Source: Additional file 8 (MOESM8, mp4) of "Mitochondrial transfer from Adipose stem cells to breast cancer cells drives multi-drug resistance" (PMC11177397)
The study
The authors isolate mitochondria from human adipose stem cells, add them to cultured breast cancer cells ("MitoCeption"), and test how the recipient cells behave under chemotherapy, in normal oxygen or in chemically induced hypoxia (cobalt chloride).

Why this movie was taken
It appears to belong to the doxorubicin assay filmed with a Holomonitor M4 digital holographic microscope. The cells are most likely MDA-MB-231 (1 µM doxorubicin), but MCF-7 (2 µM) cannot be excluded. Nothing printed says whether this well received mitochondria or which oxygen condition it had. It is a single tilted 3D view without fluorescent markers; colour and relief give height, from pale pink (-1.3 µm) through magenta and dark blue to cyan and white (13.2 µm). Scale bar 100 µm. The methods state one image per hour for 24 h; the movie has 26 frames and no printed clock.

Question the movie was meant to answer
How do the number of cells and the area they cover change over about a day in doxorubicin, for comparison between wells with and without added mitochondria?

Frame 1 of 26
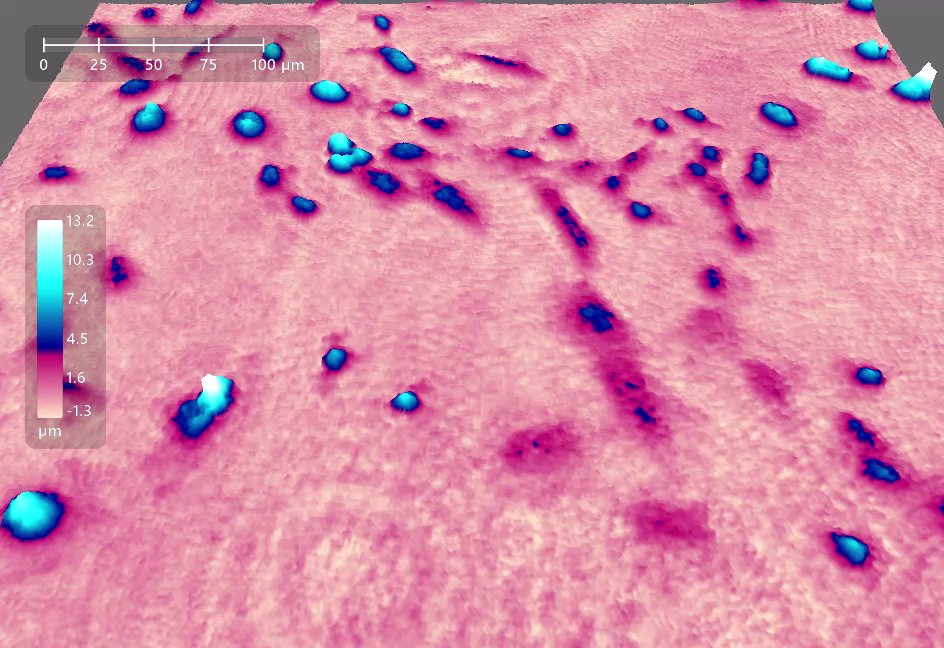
These are human breast cancer cells growing on a culture surface, where actin-based protrusions and integrin adhesions spread each cell and contractility rounds it up. Mitochondria supply ATP and reducing power for this work and for repair. Doxorubicin intercalates into DNA and traps topoisomerase II, leaving double-strand breaks, and its redox cycling also stresses mitochondria. Cells may arrest, often enlarging and flattening, or shrink, round up and detach. The experiment asks whether mitochondria from adipose stem cells shift that balance, though this well's treatment is unknown.

At the start the population is sparse, with much bare substrate, and already mixed. Well-spread cells lie only about 2-5 µm high, several of them elongated, with thicker patches that are probably nuclei or dense perinuclear cytoplasm. Others are compact and reach about 7-13 µm, including a tight cluster of three. These could be mitotic, poorly attached or dying; one time point cannot tell. Height is inferred from optical phase, so denser cytoplasm also reads as taller. Most cells are scattered singly or in loose strings rather than cohesive islands, which fits mesenchymal-like MDA-MB-231 better than MCF-7 but does not prove it. Drug damage cannot be judged yet; this is the baseline for number and spread area.

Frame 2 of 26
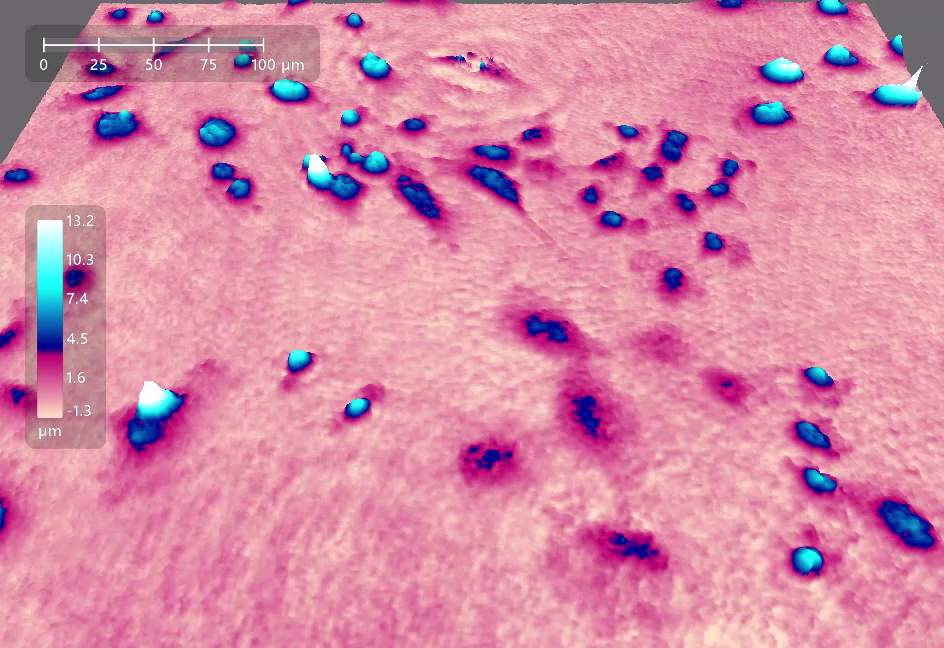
The cells are still motile and adhesive about an hour in (at one image per hour), so the actomyosin machinery and its ATP supply are working in at least part of the population. The clearest case is the elongated cell near the centre: relative to its neighbours its body has moved away from the central pair, become compact and thicker, and left a thin straight process behind. This fits a cell pulling its rear forward while a retraction fibre stays anchored by old adhesions. In the central pair, the more elongated cell has shortened and broadened, gathering its thick patches into one core.

Thickening is general: bodies taller than 6 µm rise from 15 to 23 while the height of the bare substrate barely changes, so cells are drawing cytoplasm together rather than the phase baseline shifting. Three companion wells, also unlabelled, thicken in the same hour, so recovery from handling is a likelier cause than anything special to this well. The whole field has shifted, so cells lost or gained at the edges are not deaths or divisions. Neither is clear here, and reshaping this early need not be a doxorubicin effect.

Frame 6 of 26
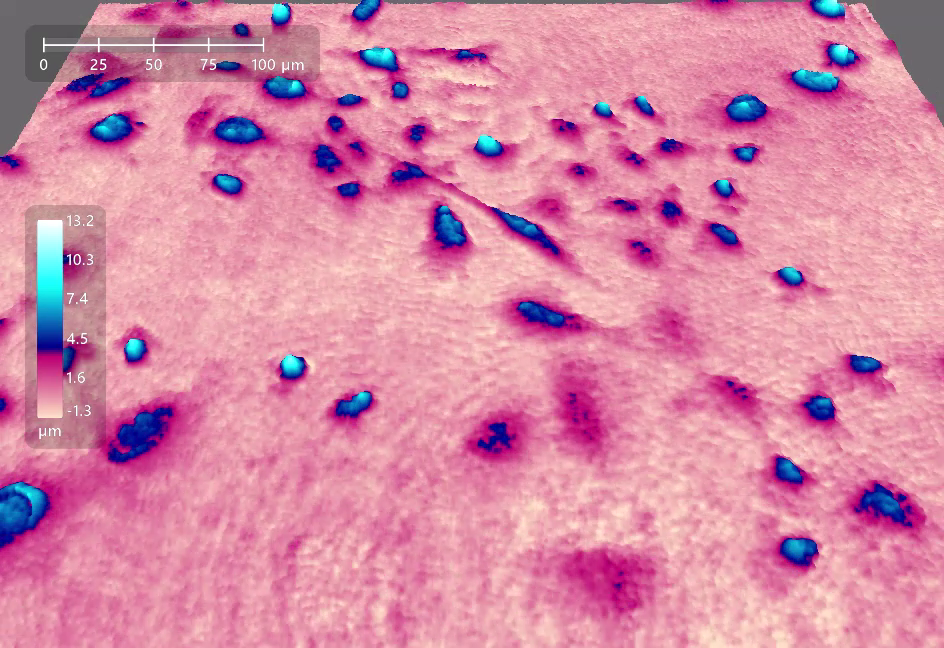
Over these four or so hours the cells keep crawling, contracting and respreading, so adhesion turnover and actomyosin still have energy, and no widespread death is visible. The elongated central cell reverses: its thin process lengthens, then the body slides along it, leaving a new tether behind that reaches another cell. The process I called a retraction fibre was therefore at least partly a track or leading extension, and the cell probably switched polarity.

The upper cell of the central pair contracts into a dome, then flattens and elongates again, so rounding here can be reversible contractility rather than mitosis or death. The tight cluster first heaps into one tall peak, then loosens into separate, lower cells. Toward the near left, a very tall body on top of a flat cell gives way within an hour to two small bodies beside that cell. The optical volume of the whole group hardly changes, so the two probably came from the tall body, either by division or as overlapping cells moving apart; arrival of neighbours is less likely but not excluded. Other flat cells thin further, and one beyond the central pair has just rounded up. Doxorubicin arrest usually takes longer to show.

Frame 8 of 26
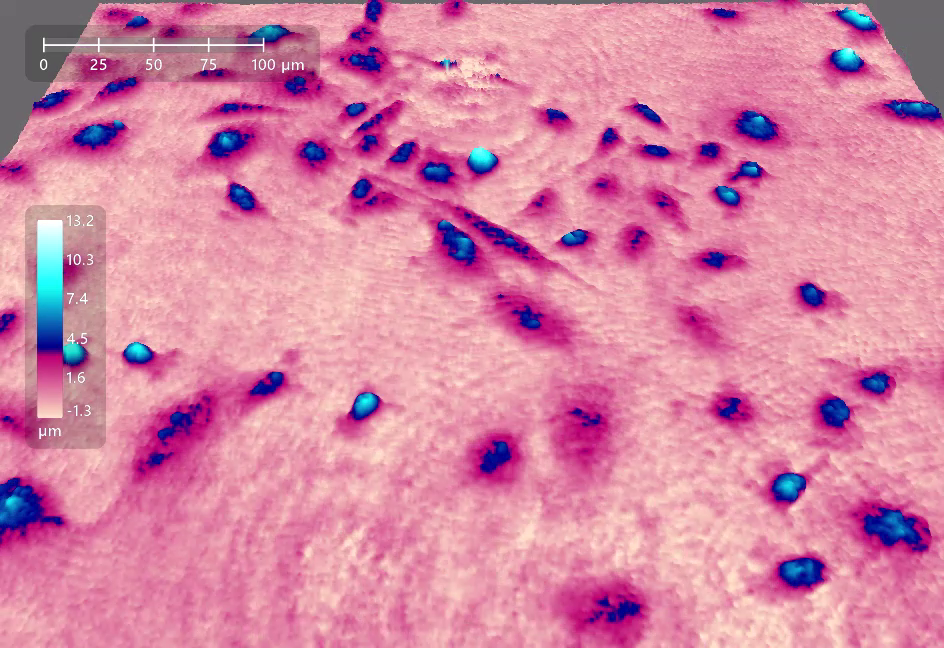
The population is still remodelling its adhesions and cortex, and over these two hours spreading outweighs rounding: bodies taller than 6 µm halve, from 20 to 10, while covered area rises from about 12% to 13%. The spindle cell anchors at both ends: its front extends away from the old tether while its body drops from a thick ridge to a thin strip, probably because actin-driven protrusion redistributes its cytoplasm. The cell just nearer withdraws its tail into a compact oval, then within an hour spreads into a sheet about a third larger in area around a small core. Toward the near left, a round cell that has stood about 9-11 µm high since the second frame drops to about 5 µm and elongates, while its neighbour rounds up and stays tall. Rounding, even for hours, is therefore a poor sign of death here.

The bright rounded cell beyond the spindle stays tall and becomes rounder; mitosis, weakened adhesion and early death all remain possible. The compact cell that has been lying beside the spindle lowers and becomes two-lobed; since it was already there as a single tall body, contraction or early division could explain the lobes, but not arrival. Population-wide loss is not evident, and this spreading could be recovery as easily as a drug effect.

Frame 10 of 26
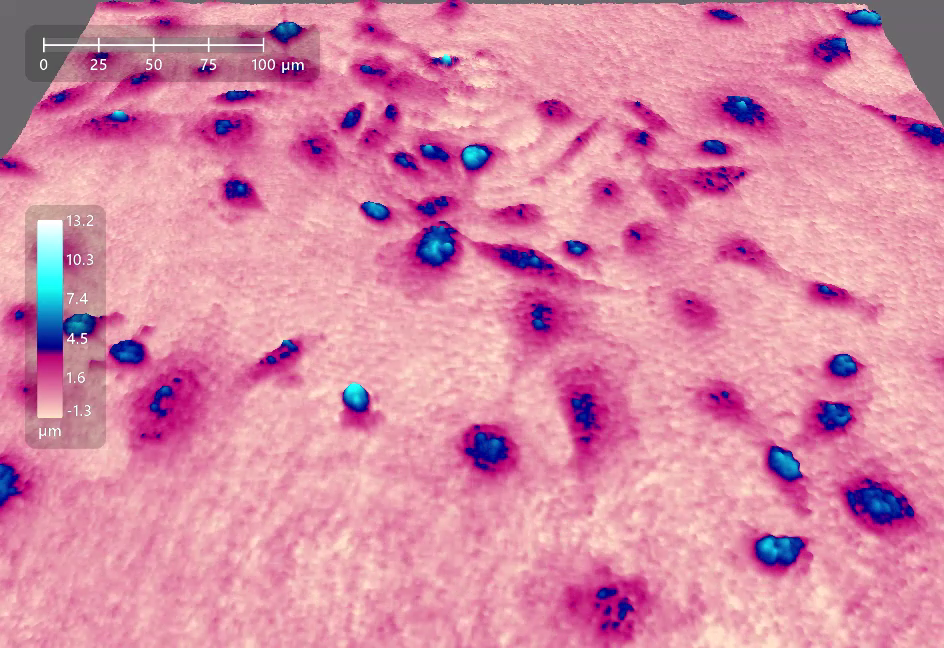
The cells keep switching between spreading and contraction, so adhesion and cortical tension still look reversible about nine hours in. The tall rounded cell beyond the spindle drops to a lower oval, then domes again within the next hour. That swing makes committed detachment less likely, though it rules out neither mitosis nor stress.

The spindle cell first thickens, then shortens as its body moves toward its front, leaving a thin tail: probably myosin-driven retraction after rear adhesions release. The compact cell beside it pushes a thin lamella away from the spindle and gathers its thick cytoplasm into one dome, so its earlier lobes look more like contraction than division. The cell just nearer us, which spread two hours ago, stays broad and low, so not every flattening is a brief swing; this could be settled respreading or early drug-induced flattening. The next flat cell, nearer again, draws back into a thicker, tapered shape, its peak rising from about 3.5 to 4.4 µm, so its flattening is not fixed.

Toward the near right, a tall cell now has two lobes; without separation, that could be early cleavage or just cortical reshaping. No widespread loss is evident.

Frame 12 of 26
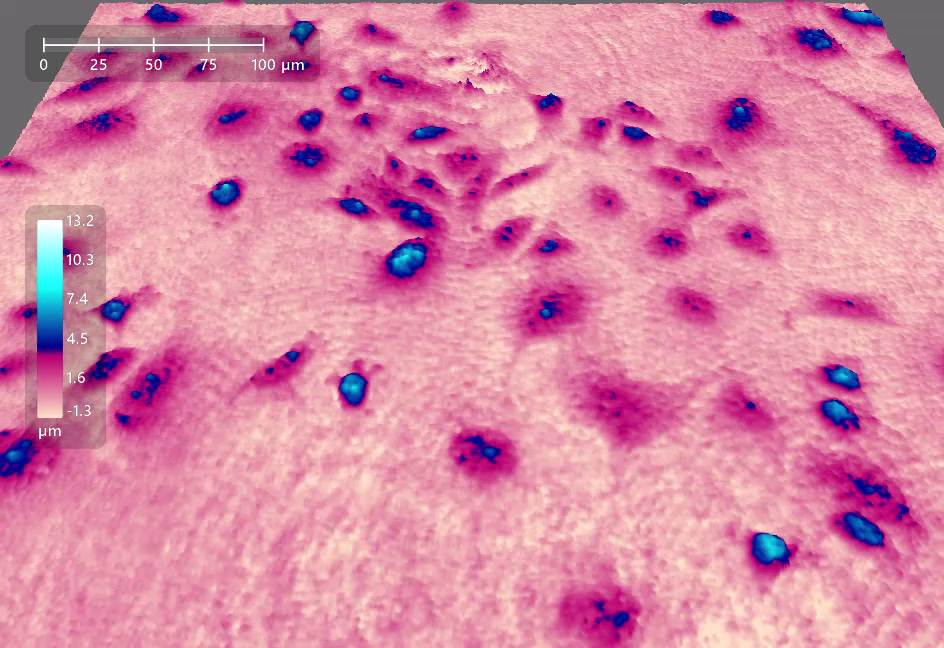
The cells are still cycling between contraction and spreading about eleven hours in, so the motility machinery keeps its ATP supply in many of them. The spindle cell withdraws the process on its far side from the domed cell, then its body slides past that neighbour toward a small crowd of cells, as if its polarity has switched again. The domed cell first lowers, then draws in much of its flat margin and thickens. The tapered cell nearer us pulls to a point, then within an hour spreads into a very thin sheet with almost no thick core. Probably renewed protrusion redistributes its cytoplasm, though thinning from drug stress is possible.

Toward the near right, the two-lobed cell returns to a single dome, so its lobes look like cortical reshaping rather than cleavage. Another compact cell meets a broad neighbour and appears to slide along it. The tall cell beyond the spindle lowers against a neighbour, after which I cannot follow it confidently. No widespread loss is evident.

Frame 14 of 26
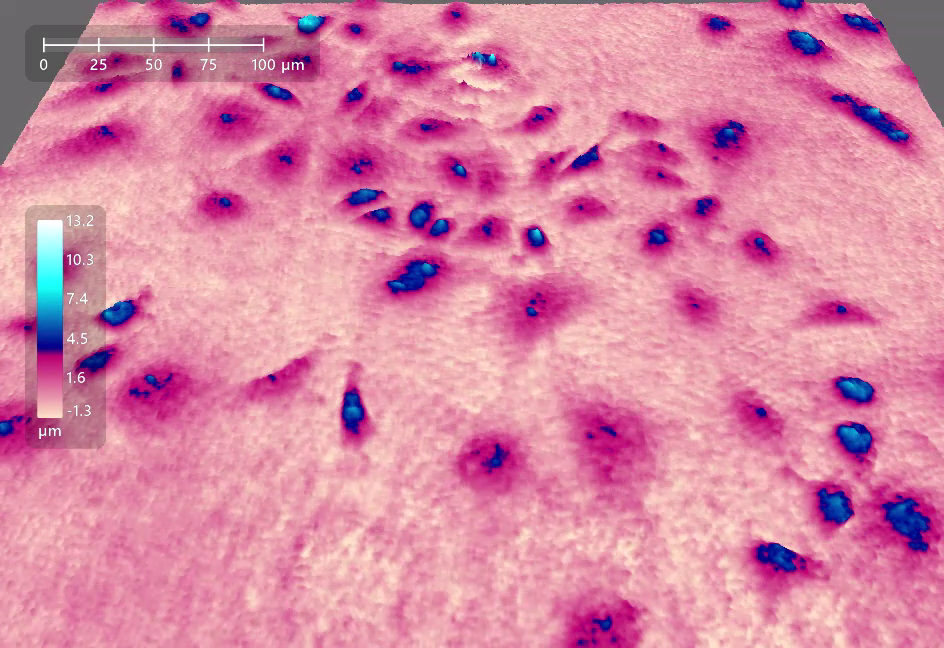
The cells still reverse rounding about thirteen hours in, so adhesion and protrusion remain active and rounding is still not a commitment to die. Spreading now dominates: only two bodies stand above 6 µm, down from five two hours earlier. The domed cell flattens and elongates within an hour, then stays low. The tall near-right cell that once showed two lobes also spreads as a single cell, further evidence for cortical reshaping rather than division. Nearby, the compact cell stretches along its broad neighbour, then rounds up and separates while the neighbour thickens; contact inhibition of locomotion is possible.

The very thin cell pulls out a point, then withdraws it into a broad sheet. It has now stayed thin for about two hours but still reshapes its edge, which argues against collapse without excluding drug-induced flattening. In the crowd, cells rearrange and a touching compact pair appears; hourly sampling cannot separate division from arrival. Two compact cells toward the right edge stay thick, making them better candidates for lasting poor adhesion or stress. No population-wide loss is evident.

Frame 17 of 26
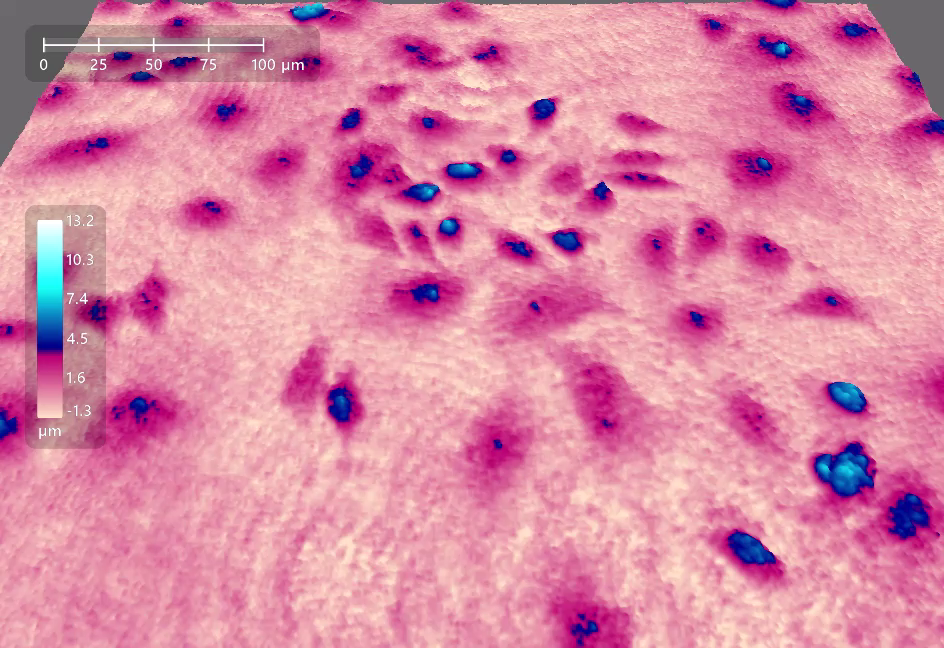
About sixteen hours in, the cells still convert between rounded and spread forms, so working adhesion and contractility persist in much of the population. The tapered cell nearest the left foreground rounds into a dome within an hour, then partly lowers as a flat neighbour draws alongside. The elongated central ridge spreads a thin skirt around a smaller core, and a tall cell at the left also flattens. The very thin cell lengthens while staying low, which suggests active remodelling rather than collapse.

Toward the right edge, one tall cell remains compact, but the other spreads, weakening my earlier suggestion of lasting poor adhesion. It and the cell below it then give way to one large, multilobed mass. The lobes probably reflect crowding or overlap; blebbing is possible but not resolved.

In the crowd, a round cell peaks near 8 µm, and an hour later two tall bodies lie close together with a smaller round one nearby. One of the tall pair was already standing there an hour earlier, so the two are not sister cells. The other two hold nearly twice the optical volume of the peaking cell, so division alone does not explain them; neighbours contracting or moving in probably contribute. Population-wide loss is still not evident.

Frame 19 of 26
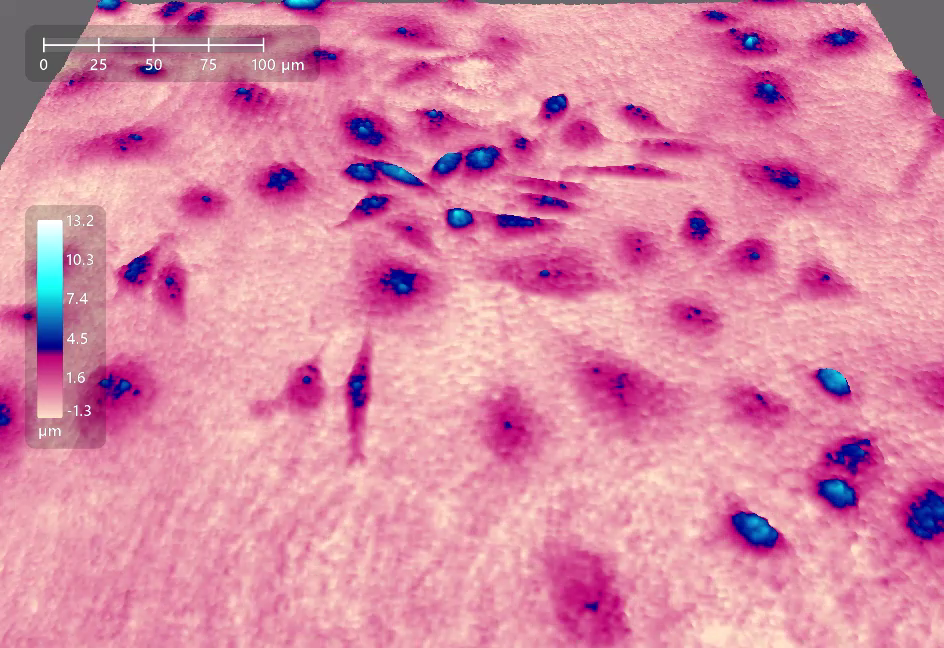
About eighteen hours in, the cells still build and release adhesions in many places, with no sign of widespread loss. The dome nearest the left foreground sends out one process, then stretches within the next hour into a narrow spindle with processes at both ends. Its flat neighbour draws in around a small core and trails a thin tail, probably through myosin-driven retraction.

Toward the right edge, the multilobed mass resolves within an hour into a flat cell and a tall one, which later shortens into a compact dome. That favours overlap of two contracted cells over apoptotic blebbing. The tall cell just beyond them stays compact throughout and remains a candidate for weak adhesion or stress.

In the crowd, several cells lengthen into roughly parallel spindles, perhaps aligned by contact with neighbours. The two tall bodies meet and remain side by side, while another thick pair appears nearby; neighbours converging or contracting could explain both, so neither establishes division.

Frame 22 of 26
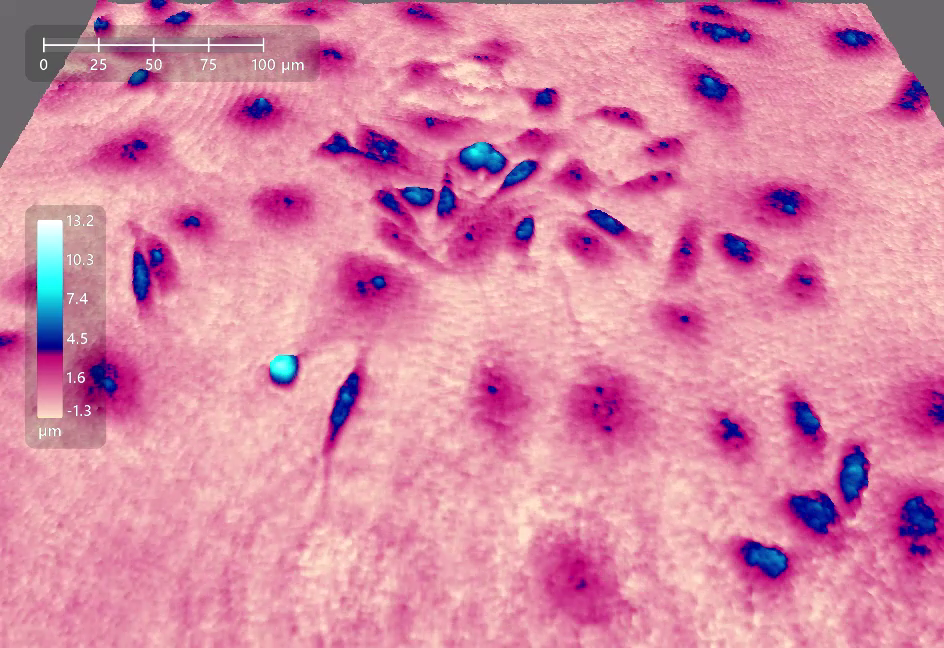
About 21 hours in, most cells are still pulling and respreading, but one rounds up abruptly. The spindle's flat neighbour withdraws its tail and thickens within an hour, narrows, then becomes a small, smooth sphere about 10 µm tall with one fine strand still attached. This returns it to an earlier form: the same cell stood about 9-11 µm high for some five hours at the start, before it spread about seven hours in. Cortical tension has probably rounded it as its adhesions released. Having been round for hours before makes mitosis a weaker explanation, but mitosis, detachment and early death all still fit; division or respreading would separate them. The spindle beside it keeps its shape and trails a longer, thinner tail.

Toward the right edge, the persistently compact cell peaks, then lowers and elongates, so it was not lastingly non-adherent as I suggested. In the crowd, the two tall bodies press together into one lobed mass, which favours contact or overlap over a completed division. The broad flat cell nearer us draws in its far-reaching margin and moves against the crowd, leaving a faint strand that is probably a retraction fibre. Widespread loss is still not evident.

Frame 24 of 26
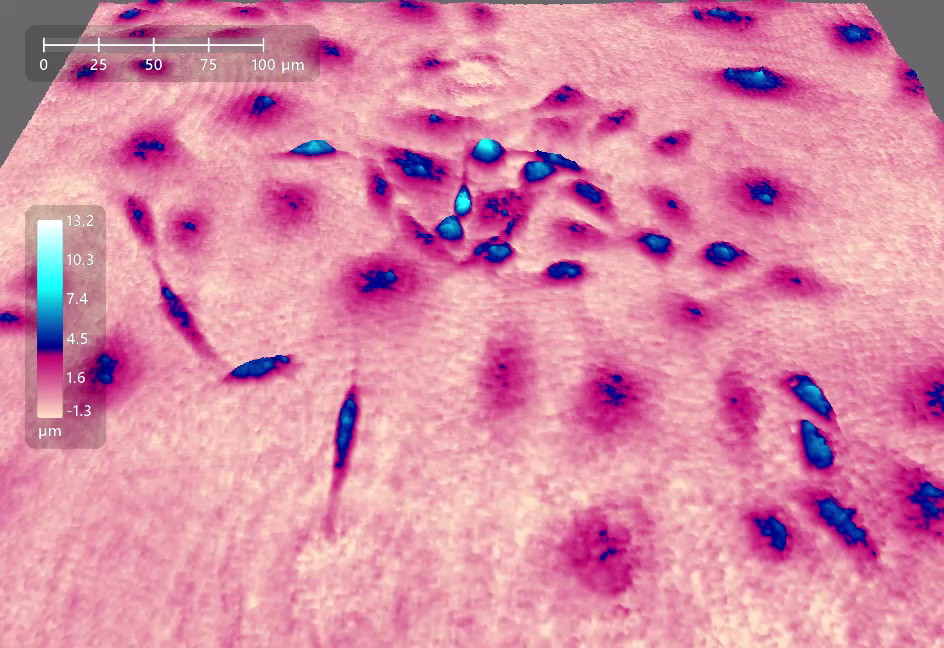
The smooth sphere was not dying or detaching for good: the cell rebuilds adhesions within an hour, stretching out as one tapered body, and stays compact and low through the next. No pair of daughters appears, so a reversible surge of cortical tension fits best. A brief, failed mitosis is less likely, though unmarked chromatin leaves it open.

The nearby spindle shortens and thickens, then lengthens again further along its path, probably alternating myosin-driven contraction with renewed protrusion. Beyond them, the paired cells at the left come apart: one sends out a process, then moves along it as a long spindle toward the respread cell, leaving a thin strand toward its former partner.

In the crowd, the lobed mass separates into two bodies, supporting contact between two cells. Another cell there becomes a tall teardrop on fine strands, and its fate is open. Toward the right, two neighbours briefly form one mass, then part again. About 23 hours in, drug-driven loss is still not evident.

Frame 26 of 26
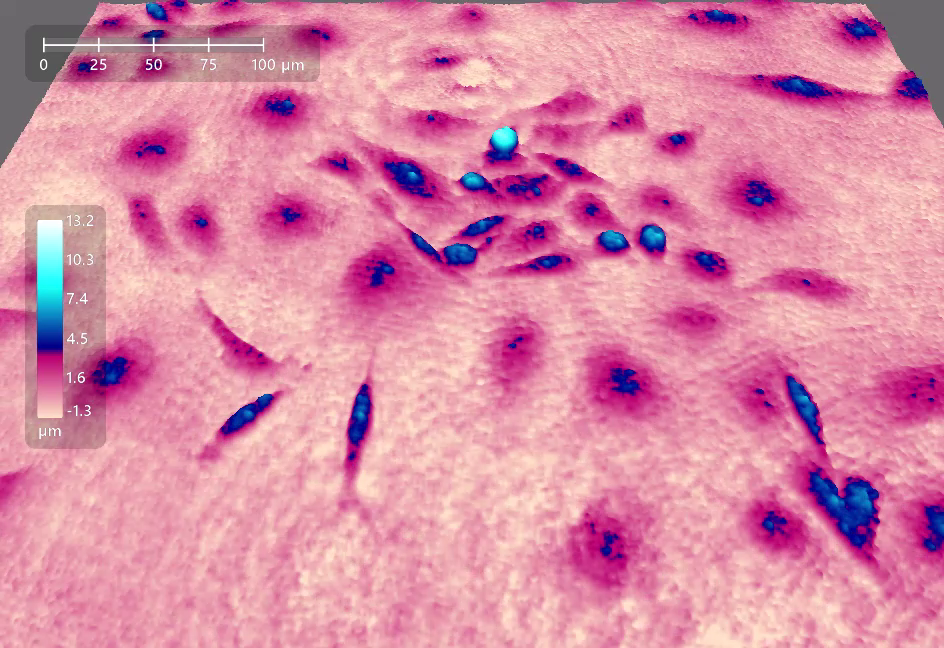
About 25 hours in, if sampling was hourly, most cells still spread, crawl and pull, so the movie ends without evident population-wide loss. About 45 cells are in view against about 50 at the start, a small difference that edge traffic and overlap in the crowd could produce. At the left, the respread cell elongates into a spindle and draws away from its neighbour, which loses its thick core and becomes a thin, curved sheet. Toward the right, the close pair comes apart. One cell becomes a spindle, while the other meets a thicker neighbour and forms a two-lobed mass by contact, not division.

In the crowd, a cell already domed two hours ago keeps rising, from about 8.6 to 10.4 µm, into a near-spherical shape, probably through cortical tension and loosened adhesion; mitosis, stress and early death remain open. The tall teardrop cannot be followed reliably among its neighbours. At the crowd's edge, two compact bodies of similar size stand where one was. Division is possible, but each is as large as the single cell before, and another tall body is lost from view in the crowd in the same hour, so arrival fits too.

Persistent motility does not exclude DNA damage or arrest, and only matched wells could reveal a mitochondrial effect.

